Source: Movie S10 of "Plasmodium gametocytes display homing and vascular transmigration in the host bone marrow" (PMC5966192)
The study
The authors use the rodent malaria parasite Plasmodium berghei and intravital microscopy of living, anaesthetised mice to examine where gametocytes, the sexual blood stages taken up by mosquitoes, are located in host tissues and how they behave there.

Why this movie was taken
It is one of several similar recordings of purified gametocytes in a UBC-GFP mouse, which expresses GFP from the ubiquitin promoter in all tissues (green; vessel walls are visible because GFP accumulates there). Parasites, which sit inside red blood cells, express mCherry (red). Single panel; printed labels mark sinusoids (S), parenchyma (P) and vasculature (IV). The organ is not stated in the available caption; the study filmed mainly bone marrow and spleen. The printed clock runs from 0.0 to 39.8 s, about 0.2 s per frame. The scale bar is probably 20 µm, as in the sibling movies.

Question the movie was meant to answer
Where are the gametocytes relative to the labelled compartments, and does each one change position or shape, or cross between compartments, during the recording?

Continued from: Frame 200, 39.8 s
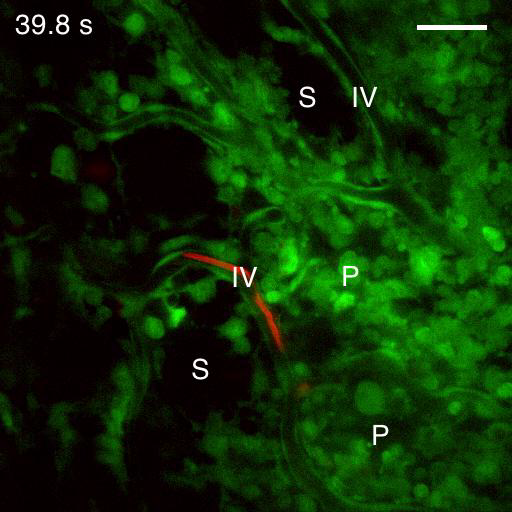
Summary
Blood flow carries purified gametocytes inside red cells through a branching set of narrow vessels beside sinusoids in a haematopoietic organ, probably bone marrow or spleen. Infected cells came and went from 0.0 to 39.8 s, singly or in small groups, with some in view in more than half the frames and a peak at 16.6-18.8 s. Long mCherry traces filled part of the central vessel (1.6, 24.0, 35.2, 39.8 s) or the upper vessel (15.6, 26.0, 35.6 s), and these lumens were usually empty in the next frame, 0.2 s later. This implies at least hundreds of micrometres per second, too fast for crawling. Scanning probably stretched the traces, since a GFP-bright host cell, probably a leukocyte, gave a similar streak at 31.8 s. Compact bodies at 14.2 s were close to single red-cell size. Laid over one another, almost all the visits fall on the same narrow paths: an arched channel, a limb from above and a side branch all meet the central vessel, and a capillary beside a curved GFP strand points to it. Probable leukocytes, by contrast, moved along one wall at about 6 µm/s (14.4-17.6 and 32.2-33.4 s). GFP-lined walls stayed in place throughout.

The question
Largely answered for the moving cells. The bright gametocytes in the labelled vessels are intravascular and move with the blood: the pairs at 1.0/1.2, 1.6/1.8, 15.6/15.8, 26.0/26.2 and 35.2/35.4 s show passage without lasting arrest. None was seen crossing a wall. Movement between connected vessels occurs within one lumen. Brief bodies in tissue labelled parenchyma (25.2, 27.0, 38.4, 39.8 s) recur along fixed lines, so perfused capillaries are very likely, although one optical section cannot show each capillary wall. Shape change is unresolved, because single cells cannot be followed between frames and scan motion distorts outlines. One dim mCherry patch, in an unlabelled dark space that is probably a sinusoid, stayed fixed throughout with no GFP signal. It may be a static gametocyte out of focus, as marked static gametocytes in a sibling recording also look blurred and still, but it is too dim to be sure. Rare or slower crossing is not excluded.

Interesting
1. Bright moving gametocytes used the narrow vessels but were not seen in the two labelled sinusoids. Those sinusoids might be poorly perfused or fed by other routes, or infected cells might pass there too fast or out of focus. Confidence is low. Fluorescent dextran, labelled uninfected red cells and faster z-stacks would distinguish these.

2. In the wider channel below the upper junction, GFP-bright cells took seconds to move some 8-18 µm along the wall, while gametocytes there were gone in one frame, and gametocyte traces elsewhere were about half the lumen width. Mature gametocytes may travel in the core flow with little endothelial adhesion, where leukocytes roll. Confidence is moderate for rolling and core transport, low for weak adhesion. High-speed imaging could compare them with uninfected red cells and asexual parasites in the same vessel.

3. Bodies in the side branch sometimes appeared in successive positions, away from the fork (5.2-6.8 s) or toward it (18.0-19.8 s), but the frames between were mostly empty and others broke the order, so they are probably separate cells in fast flow. Its flow direction remains open. Sparse photoconverted gametocytes with a vessel label, imaged faster in three dimensions, would tell.

